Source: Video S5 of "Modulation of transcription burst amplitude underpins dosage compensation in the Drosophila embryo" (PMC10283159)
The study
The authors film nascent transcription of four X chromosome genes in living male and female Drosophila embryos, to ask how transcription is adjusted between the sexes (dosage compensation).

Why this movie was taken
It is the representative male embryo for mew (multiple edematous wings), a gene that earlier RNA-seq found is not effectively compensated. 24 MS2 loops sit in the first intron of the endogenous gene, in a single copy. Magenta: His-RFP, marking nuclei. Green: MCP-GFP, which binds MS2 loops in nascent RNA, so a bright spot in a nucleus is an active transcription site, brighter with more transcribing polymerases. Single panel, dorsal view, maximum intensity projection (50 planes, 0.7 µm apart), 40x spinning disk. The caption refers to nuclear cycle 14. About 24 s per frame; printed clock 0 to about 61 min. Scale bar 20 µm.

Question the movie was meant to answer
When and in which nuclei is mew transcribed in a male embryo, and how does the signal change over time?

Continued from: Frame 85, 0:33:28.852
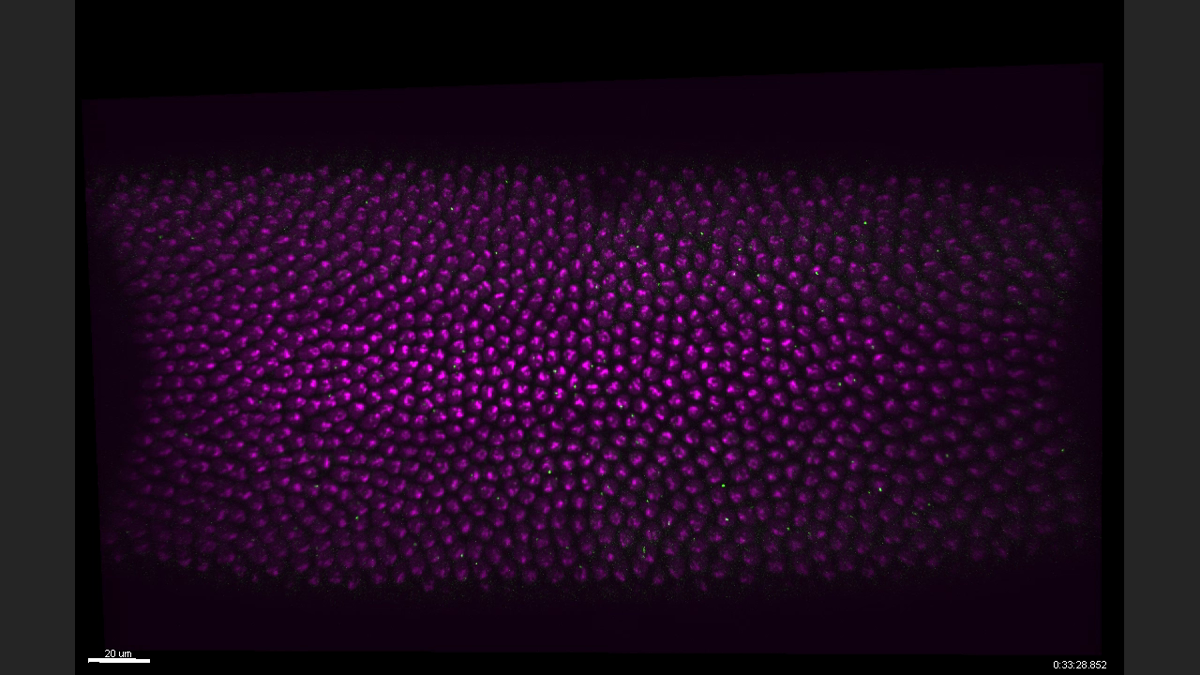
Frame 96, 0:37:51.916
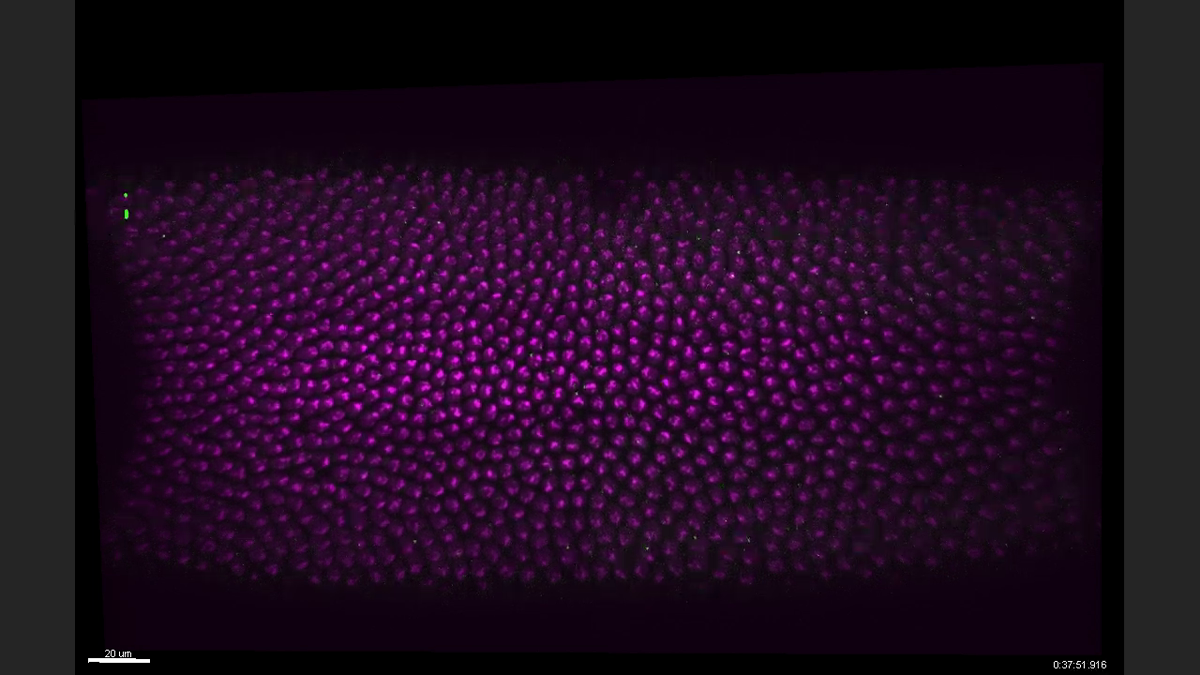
Mew output keeps falling: about half as many nuclei carry a clear MCP-GFP spot as at 33:04, and most remaining spots are weaker. The loss is gradual and scattered. One locus beside the dorsal midline region holds its spot to about 35:04 and fades by 35:52, and the strong lateral spots of 33:28 are gone by 37:51. A cluster near the midline persists to 37:04 but leaves only a faint spot now. On one lateral side, an early spot is lost while a position close by gains one from 35:52 and keeps it, so some promoters still fire.

Probably initiation is becoming rarer as an activator wanes or repression builds, letting loaded polymerases clear without replacement. His-RFP also dims, but only by a few per cent between equally soft frames, and MCP-GFP background holds steady, so bleaching or deeper nuclei could hide some weak loci but not half of them.

The two intense specks at one end appear abruptly, are elongated and are far brighter than any transcription site, so they are not mew activity. Nuclei remain in interphase with their chromocentres.

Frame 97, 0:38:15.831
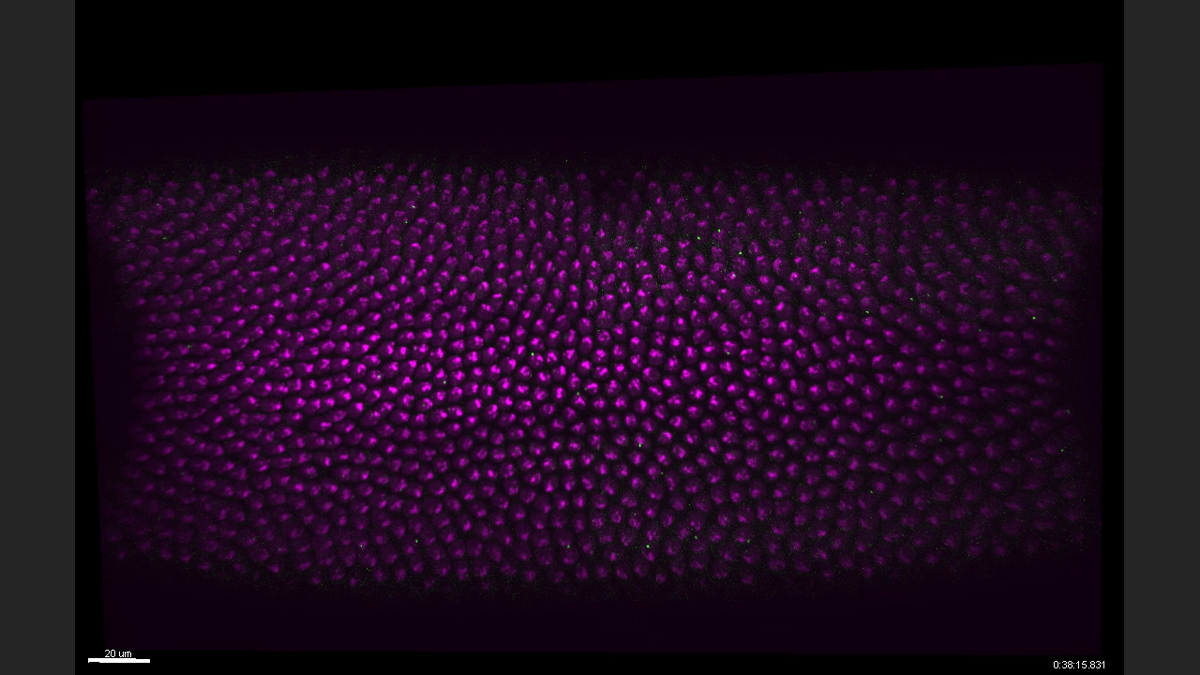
Mew remains active in a scattered minority of nuclei, with no measurable change in transcription over these 24 seconds. Many MCP-GFP spots keep their positions, including one near the dorsal midline, several along one lateral side and others toward the end opposite the intense specks, so those loci still carry nascent intronic RNA.

Spots look stronger because detail sharpens across the embryo at the same time, as it did at 28:41 and 33:28. Compared with those equally sharp moments, only about 9% of visible nuclei now have a spot, down from about 15% and 24%. The fall in mew output is thus real: the first bout of firing has largely subsided within about ten minutes, and almost none of the loci bright at 28:41 are still lit. Probably most promoters fired once for several minutes and then paused as initiation became rarer.

Both intense specks at one end have vanished within one frame, which supports excluding them as transcription sites. Nuclei keep their spacing and chromocentres, consistent with continued cycle 14 interphase.

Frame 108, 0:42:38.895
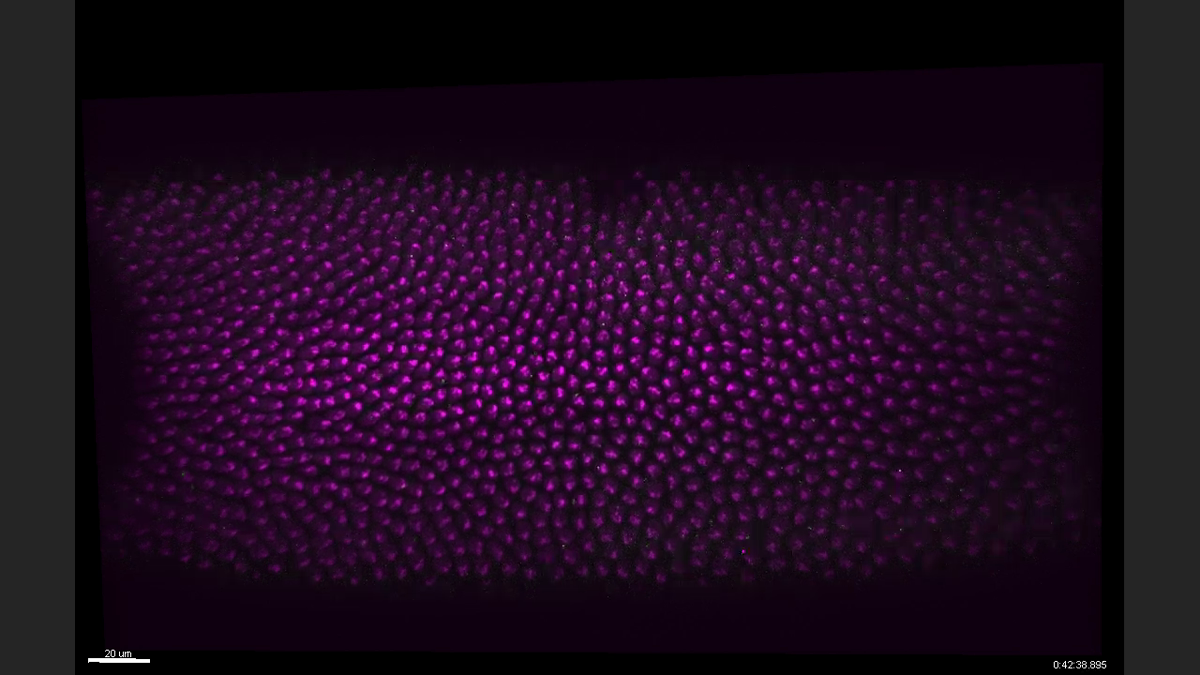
Mew transcription settles at a low level in this interval, with a scattered few promoters active and little further fall. Individual loci can be followed. One on a lateral flank keeps its MCP-GFP spot from 38:15 throughout, but ends fainter. Another near the dorsal midline brightens by about 40:39, stays strong at 41:03 and is nearly lost at 42:38, while the strongest midline spot of 38:15 has already faded by 39:03.

These staggered histories suggest intermittent promoter activity, with polymerase loading rising and then failing to keep pace with loss of intronic RNA through splicing or release. About as many clear spots remain at 42:38 as at 37:51, when the image was equally soft, so gains now nearly balance losses. The fainter look of individual spots goes with the recurring loss of image detail.

The intense speck at a lateral edge at 39:03 is brief and far too bright for mew. Nuclei remain in interphase with their chromocentres. The lateral notch is wider, perhaps because its nuclei lie deeper; a forming furrow is not established.

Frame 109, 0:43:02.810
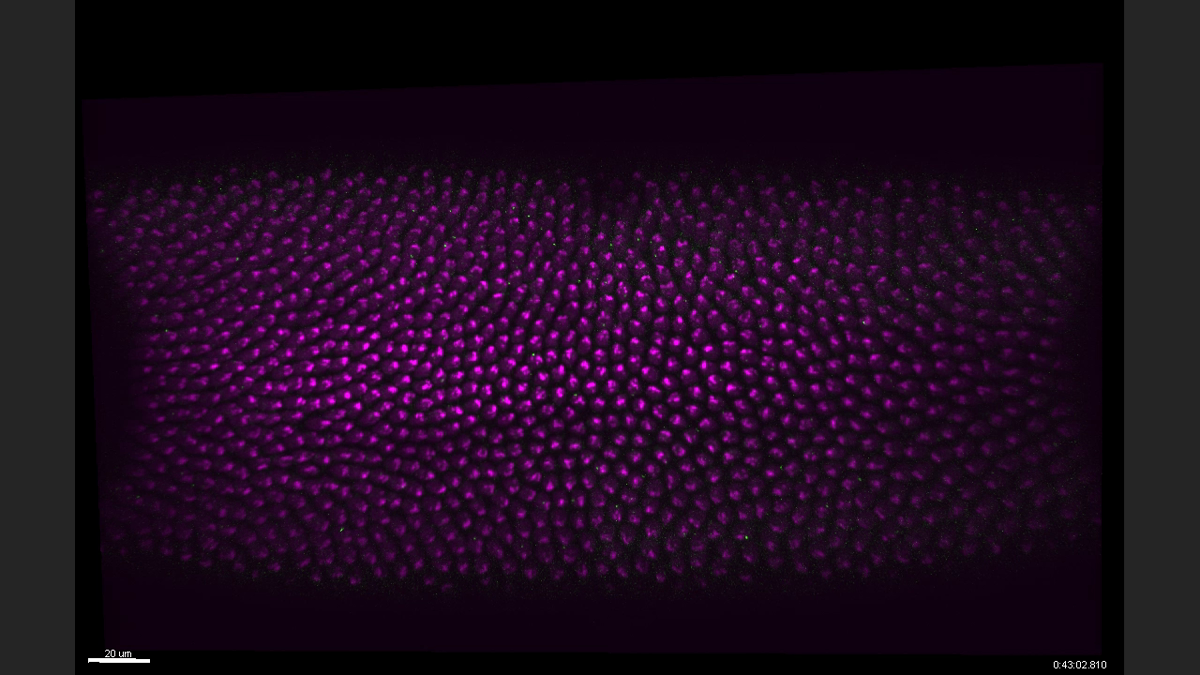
Mew remains active in a scattered minority of nuclei, and its transcription has not measurably changed over these 24 seconds. Several MCP-GFP spots, near the dorsal midline and along one lateral flank, sit where faint signal was already present at 42:38, so these loci have kept nascent intronic RNA rather than just starting to fire. Their stronger signal and the many added puncta arrive as His-RFP detail and background grain sharpen everywhere. The same step occurred at 28:41, 33:28 and 38:15, a fixed interval that points to image refresh, not synchronized promoter bursts.

Against the equally sharp 38:15, the share of nuclei with a spot is unchanged at about 9%, well below the 24% of 28:41. The embryo is therefore in a lull: mew is neither off nor still falling. Different nuclei are lit than five minutes ago, so new promoters keep firing as others pause.

The nuclei keep their chromocentres and arrangement, consistent with continued interphase. The lateral notch persists without clearly deepening, so this interval gives no further evidence of a furrow.

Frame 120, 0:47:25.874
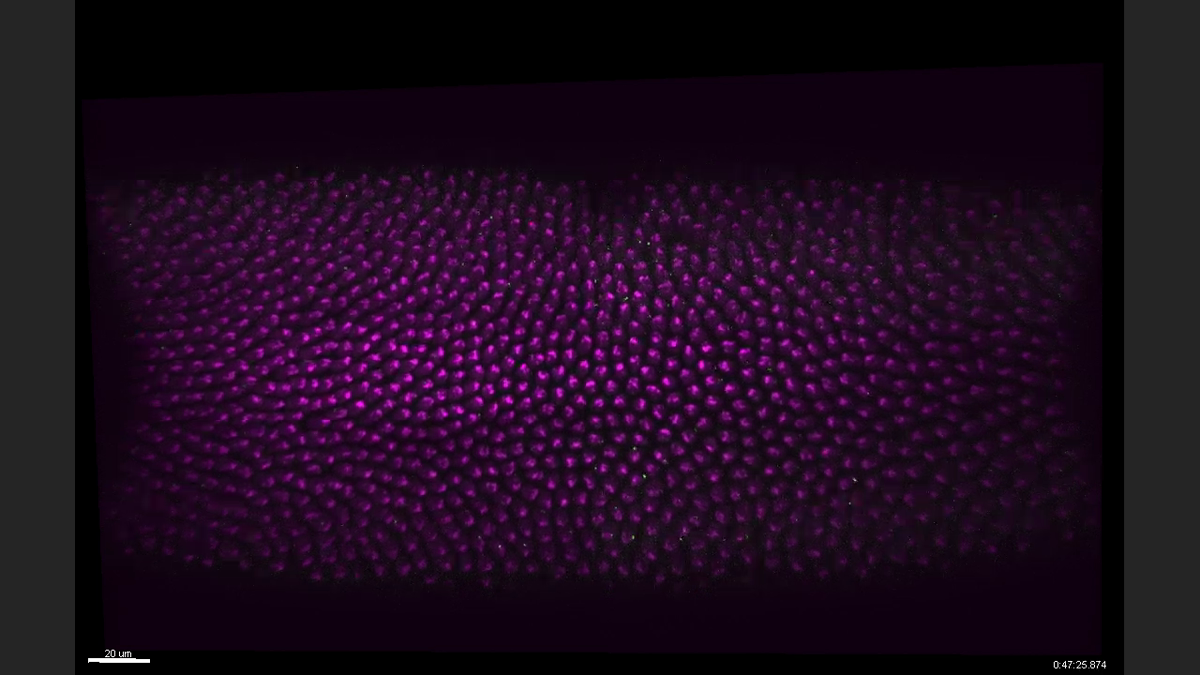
Mew firing picks up again after the lull: about two thirds more clear MCP-GFP spots are present at 47:25 than at 42:38, when the image was equally soft. The gain is strongest in the middle of the field, on both sides of the dorsal midline, from beside the lateral notch across to the opposite flank. Single loci support this. A site near the notch keeps its spot through the whole interval, and a nucleus on the opposite flank gains one by about 44:38 and holds it to 47:25. Meanwhile the clear spot near the dorsal midline at 43:02 is lost.

The middle of the field also led in the first bout of firing, so this axial bias is not new. What differs is the midline, which was among the most active places at 28:41 and now lags. Probably new positional input, axial and dorsoventral, raises initiation where it is received. MCP-GFP background differs in blocks along the embryo, which could exaggerate the pattern but does not change over time.

Nuclei keep their chromocentres and none divide, yet those nearer both ends begin to drift about 1.5 µm toward the middle, fitting the known pre-gastrulation flow toward mid-dorsal positions [PMC1794437]. The notch persists without clearly deepening.

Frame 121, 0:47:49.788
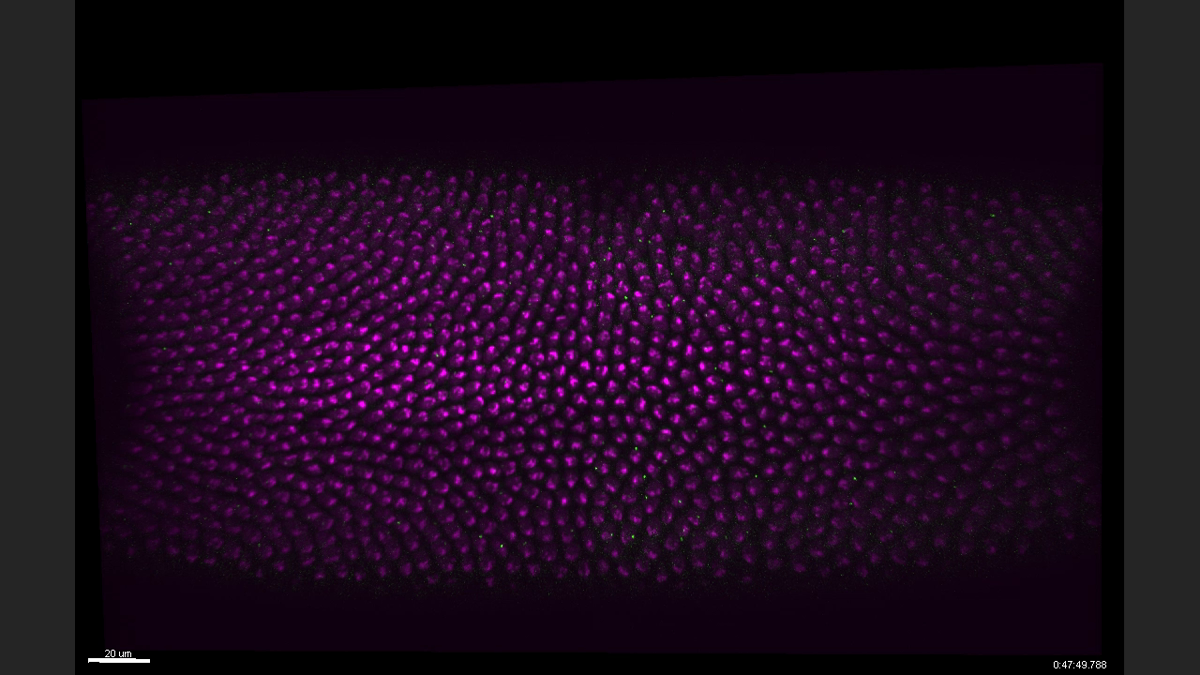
Mew transcription has not measurably changed over these 24 seconds. Many clear MCP-GFP spots of 47:25 sit at the same locus now, both in the group beside the lateral notch and in the cluster on the opposite flank, so these genes still carry nascent intronic RNA. Added faint puncta appear as His-RFP detail and grain sharpen everywhere, at the same fixed interval as before, and so are not a burst of firing.

This sharper view confirms the recovery: about 12% of visible nuclei have a spot, against about 9% at the equally sharp 43:02. Spots are densest near the notch level on both flanks and sparse along the dorsal midline, which supports position-dependent activation, but isolated ones also persist or emerge toward both ends and outer flanks. The pattern is therefore better read as a higher probability of firing than as an on–off boundary.

Most nuclei still lack a detectable spot. They keep their chromocentres and arrangement, and the notch does not clearly deepen.

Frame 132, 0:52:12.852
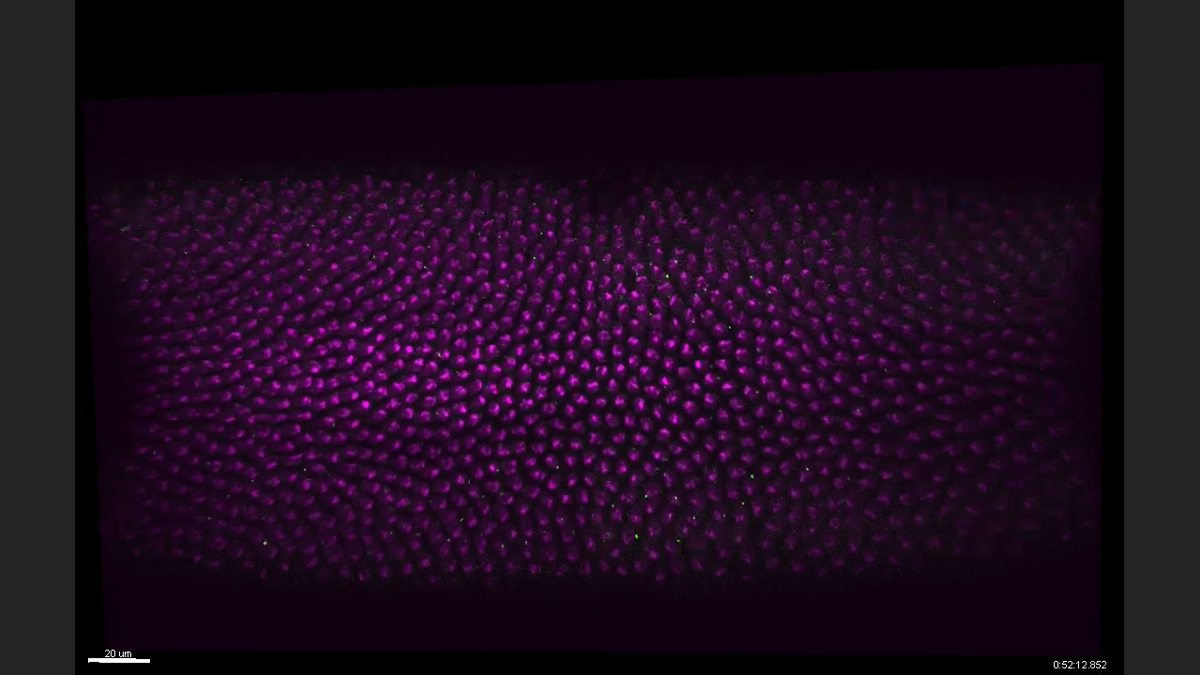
Mew firing continues to build, on both flanks more than along the dorsal midline. Beside the lateral notch, MCP-GFP spots become more numerous and stronger from about 48:37 to 51:25. The group on the opposite flank also grows and extends from the notch level toward one end; one of its strongest loci is still bright at 52:12, and a locus nearer that end strengthens by about 49:25 and is maintained. Most promoters there are probably being reloaded often enough to outlast normal loss of intronic RNA.

Fewer spots lie across the dorsal midline, so dorsoventral as well as axial cues probably bias initiation. MCP-GFP background is lower at the midline, which should make spots there easier, not harder, to see. The slight fading by 52:12 follows the recurring loss of image detail; about a quarter more clear spots are present than at 47:25, so it is not evidence of shutdown.

Nuclei nearer both ends move about 2–3 µm toward the middle in under five minutes and pack more closely, matching the dorsal nuclear flow described before gastrulation [PMC1794437]. Nuclei at the notch look somewhat dimmer and more recessed, compatible with an early fold but not proof of one. No nuclei divide.

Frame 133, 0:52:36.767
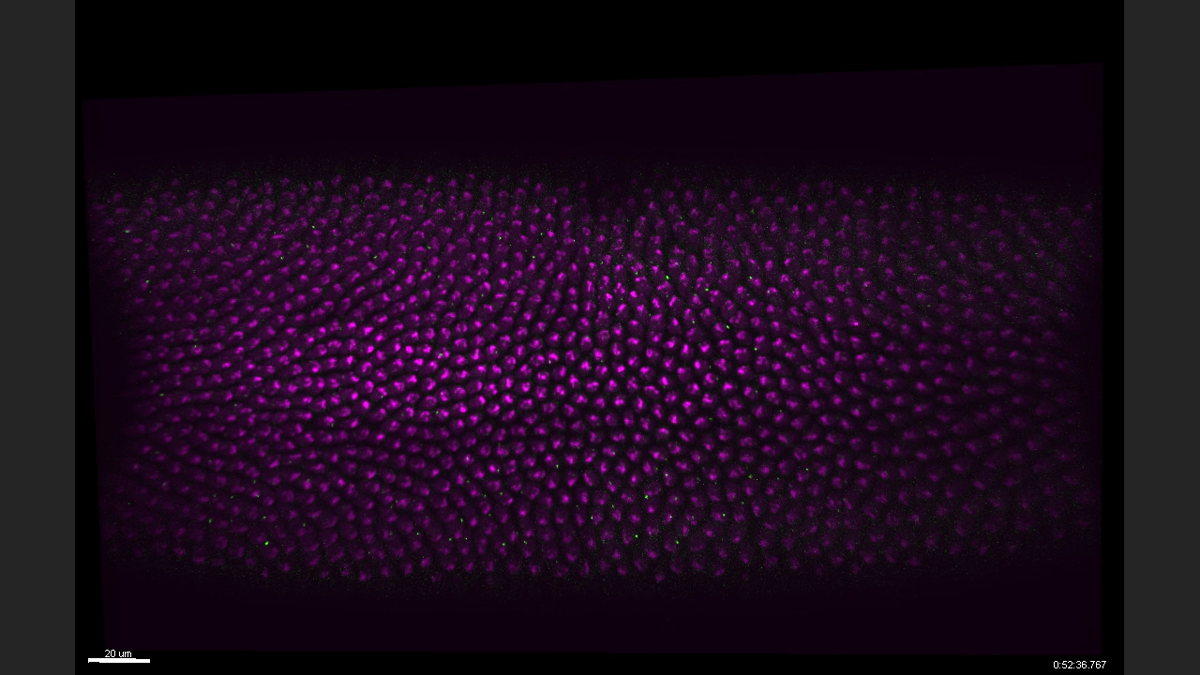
Mew transcription has not measurably changed over these 24 seconds. The strongest MCP-GFP spots stay at the same loci, beside the lateral notch, in the opposite-flank group and at one bright site on that flank nearer an end, so these genes still carry nascent intronic RNA. The many added faint puncta arrive with the same periodic sharpening of His-RFP and background grain, so they are not a burst of firing.

The sharper view shows how far mew has recovered: about 16% of visible nuclei have a spot, roughly twice the share at 43:02. It also supports a dorsoventral bias. Spots are about half as frequent along the dorsal midline as on the flanks, although His-RFP is brightest there, so poor detection alone is an unlikely explanation. Because the midline fired freely at 28:41, dorsal cues probably make firing less likely there only in this second bout. Firing is densest near the notch level and extends along both flanks toward one end, while the other end is nearly silent.

Nuclei keep their chromocentres and spacing. The notch has not visibly deepened.

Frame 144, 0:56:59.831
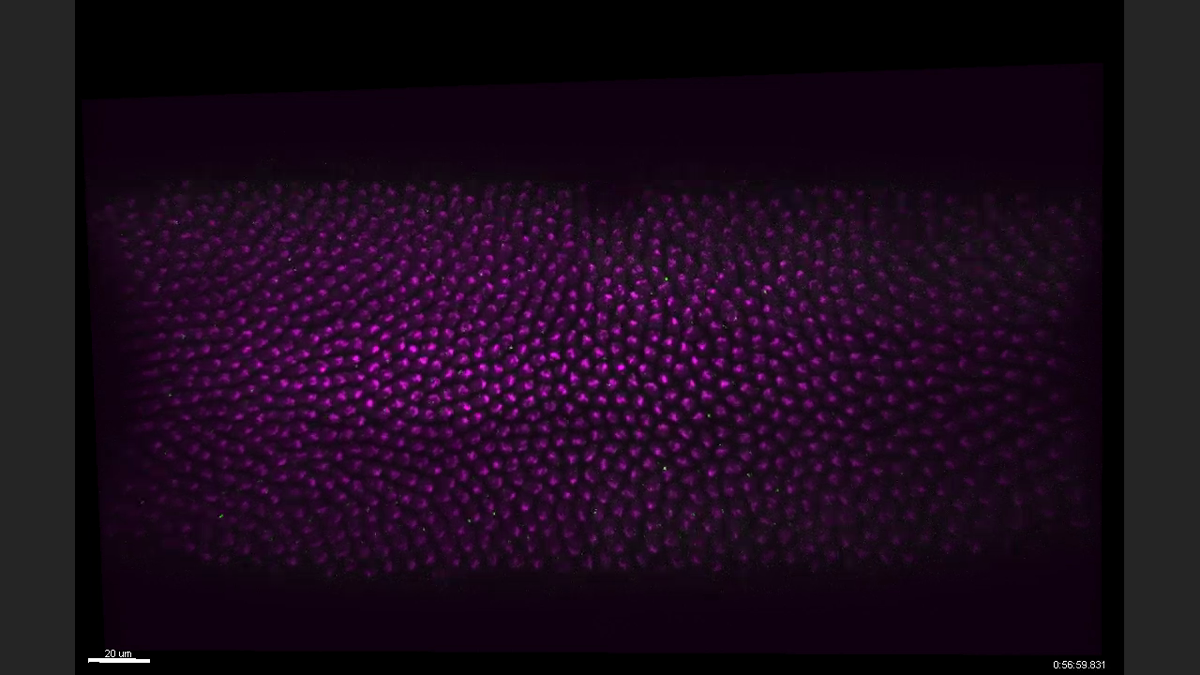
Mew activity falls again in this interval, with promoters dropping out individually rather than across a moving front. The strong flank locus toward one end keeps its MCP-GFP spot to about 55:48, weakening on the way, and is then nearly lost. Closer to the notch level on that flank, another site stays bright at 55:00 and is still present at 56:12. Sites beside the notch and on the opposite flank persist to 56:59. Such staggered turnover fits intermittent initiation, with loaded polymerases and intronic RNA clearing when reloading pauses.

One nucleus near the dorsal midline holds a spot from about 55:00 to 56:12, and a few others show spots there at the end. Dorsal cues, if involved, therefore probably lower firing frequency rather than block it.

About a third fewer clear spots remain than at 52:12, when the image was equally soft, and His-RFP has dimmed only slightly, so the decline is probably real. Nuclei near both ends keep converging on the middle, by about 3 µm. The notch is slightly more distinct, compatible with early folding, and no nuclei divide.

